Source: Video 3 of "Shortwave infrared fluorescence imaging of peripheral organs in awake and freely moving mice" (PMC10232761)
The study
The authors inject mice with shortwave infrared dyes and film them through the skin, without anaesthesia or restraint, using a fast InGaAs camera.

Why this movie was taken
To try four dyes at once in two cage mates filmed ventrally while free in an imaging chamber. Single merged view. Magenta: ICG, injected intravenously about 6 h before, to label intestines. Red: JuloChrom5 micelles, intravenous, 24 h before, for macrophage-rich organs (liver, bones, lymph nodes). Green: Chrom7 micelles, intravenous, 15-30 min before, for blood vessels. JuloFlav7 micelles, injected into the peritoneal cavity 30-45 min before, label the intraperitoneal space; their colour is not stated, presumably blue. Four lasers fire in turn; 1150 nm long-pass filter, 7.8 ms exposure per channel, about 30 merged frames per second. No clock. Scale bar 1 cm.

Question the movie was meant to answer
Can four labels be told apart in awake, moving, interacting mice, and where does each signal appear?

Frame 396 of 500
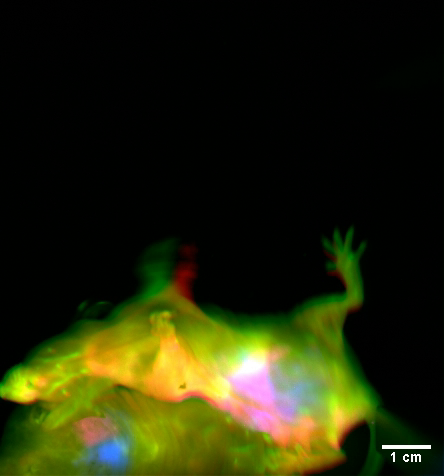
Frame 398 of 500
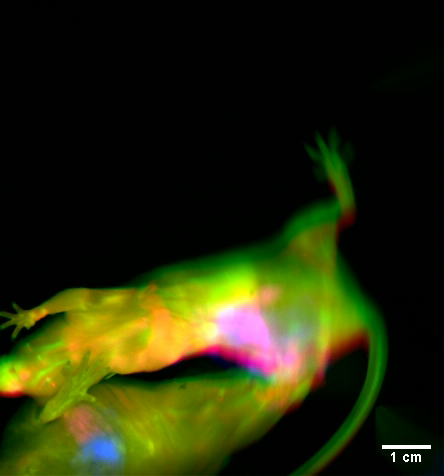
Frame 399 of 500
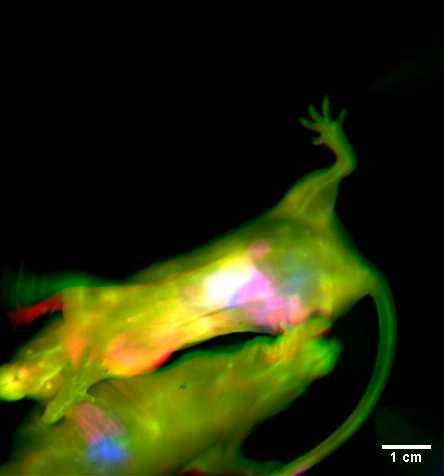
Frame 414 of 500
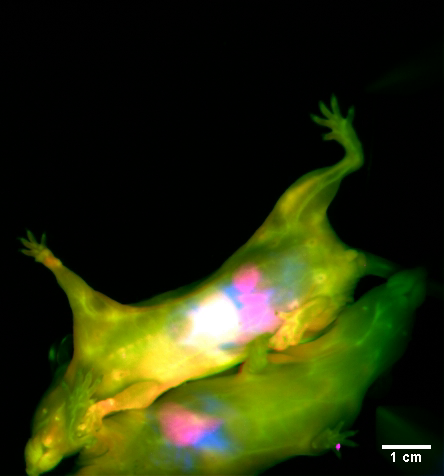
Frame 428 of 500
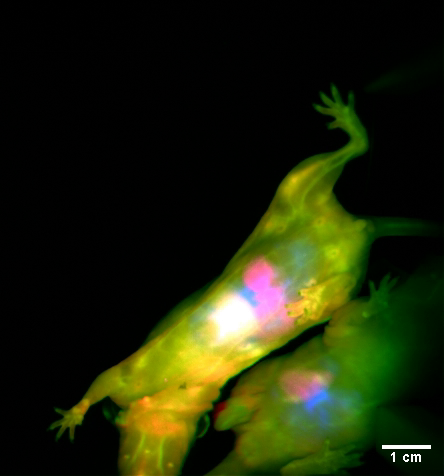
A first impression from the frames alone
Motion unmixes the saturated belly patch and reveals a focal source in the Chrom7 exposure. Seen: at rest the patch is saturated in all channels. During the swing (396, 398) a compact bright Chrom7-dominated area pulls ahead of the ICG area. The two merge again by 400. Inference: sequential exposures act here as an accidental unmixing step. The overlap is therefore not only strong ICG on a diffuse vascular background, because something compact there is also bright in the Chrom7 exposure. Candidates are a well-perfused or micelle-accumulating organ such as liver edge or stomach wall, bleed-through of ICG or JuloFlav7 into that exposure, and autofluorescent food. The notes used the splitting only to dismiss apparent separation.

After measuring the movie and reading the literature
White belly patch: overlapping dyes split by motion
In one turn by one mouse, a white belly patch split into colours because the exposures were taken one after another; the compact area bright in the blood-vessel dye's exposure was already visible at rest, and whether it is an organ or dye crosstalk cannot be told.

One mouse, in one fast swing, shows a white belly patch splitting into colours. The first reader concluded that motion uncovers something compact that is bright in the Chrom7 exposure. The tests that would name that source, unclipped single channels and single-dye or excised-organ controls, cannot be run here.

The bright area is real: a compact green maximum of about half a square centimetre. Motion does not reveal it. Green saturation lies in the blue-saturated belly in 19 of 20 sampled frames from 45 to 440, 0 of 3 earlier, and 0 of 5 later belly frames. Most of those frames are calm.

The splitting is consistent with timing, since the four lasers fire in turn. On the patch, red trails green by about 0.3 frame and blue by 0.70, fitted over five frames. One pure JuloFlav7 patch in Video 4 gives a blue lag of 0.65-0.70. This suggests that the blue part of the white patch comes mainly from JuloFlav7 and not ICG. It is one event; an ICG-only lag was not measured, the blue track rotated more than the green, and the lag requires merged frames to straddle laser cycles.

What makes the green is unresolved. For crosstalk from a concentrated JuloFlav7 pool: in three calm frames 94-96% of the green core lies in clipped blue, and the authors admit crosstalk. Against it: all 12 windows on other blue patches show little green rise, companion red falls where blue rises, nesting is only 32-54% in frames 400-420, and the same mouse later has clipped blue without green saturation. Only a pool far above display saturation would escape these.

For an organ, most likely liver: the patch is also bright in the JuloChrom5 exposure, and at 404-410 it extends headward into an area with 29-35% low-blue pixels. Against it: neither the companion nor Video 4 shows such a focus, and the low-blue part shrinks to 0-3% at 414-420. I put crosstalk at 40%, an organ at 38% and a mixture at 15%, which is close to a tie.

The paper prints the patch in Fig. 2B. Its Fig. S2 shows the single channels and may already display the green maximum, but its image could not be opened. The nearest other paper opened reports liver accumulation of related dyes. The reader's point that ICG over a diffuse background is insufficient is supported; motion as the revealing step is not. This is an ordinary multiplexing caveat.

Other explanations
1. Organ holding Chrom7 and JuloChrom5 micelles, most likely liver, beneath JuloFlav7 (about 38%). FOR: the patch is bright in red with a 0.30-0.35 frame lag; liver is the stated JuloChrom5 target; at 404-410 the green blob spreads headward and 29-35% of it has blue below 100; visibility changes with posture. AGAINST: no such focus in the companion or Video 4; at 414-420 only 0-3% has blue below 100; the calm core stays inside clipped blue. Organ identity is untested.
2. Mixture of 1 and crosstalk (about 15%).
3. ICG leaking into 968 nm (about 4%): frame 1 blue-saturated belly, magenta in the merge, has median green 175 against 158 in its ring, none saturated; a small excess remains.
4. Autofluorescent food (about 3%): paper calls SWIR autofluorescence negligible; no undyed control.
5. Separation as real internal movement: disfavoured by the sequential lags; not tested independently.

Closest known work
PMC10232761 (opened): same data; prints the white patch and reports crosstalk; does not identify the patch. 
PMC11869135 (passages opened), nearest other paper: two-colour excitation-multiplexed SWIR in mice with ICG and a chromenylium star dye, concentrations chosen to avoid crosstalk; says SWIR chromenylium dyes are plagued by liver accumulation. Differs in dyes and does not use motion. 
PMC5875465 (abstract only): motion between sequential exposures misregisters dual-energy radiographs. 
Cosco 2020 and 2021 (method papers) not found in the open collection. 
Left as new: only the use of one natural movement to suggest which exposure the blue part of the patch came from.

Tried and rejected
Green component in the blue display colour: not seen in the companion. Repeated frames: none. Shape copying after shift at 398: 0.40-0.45, inconclusive given clipping, rotation and blur. Red patch tracking from 400 failed (score 0.64-0.66), and adding frame 399 raised the blue residual from about 2 to 4 px. Video 4 lag fit has residuals of 1.3-1.6 px on slow movement, and its red window mixes ICG and JuloChrom5. Tail frames were viewed as a possible ICG timing marker but not measured.

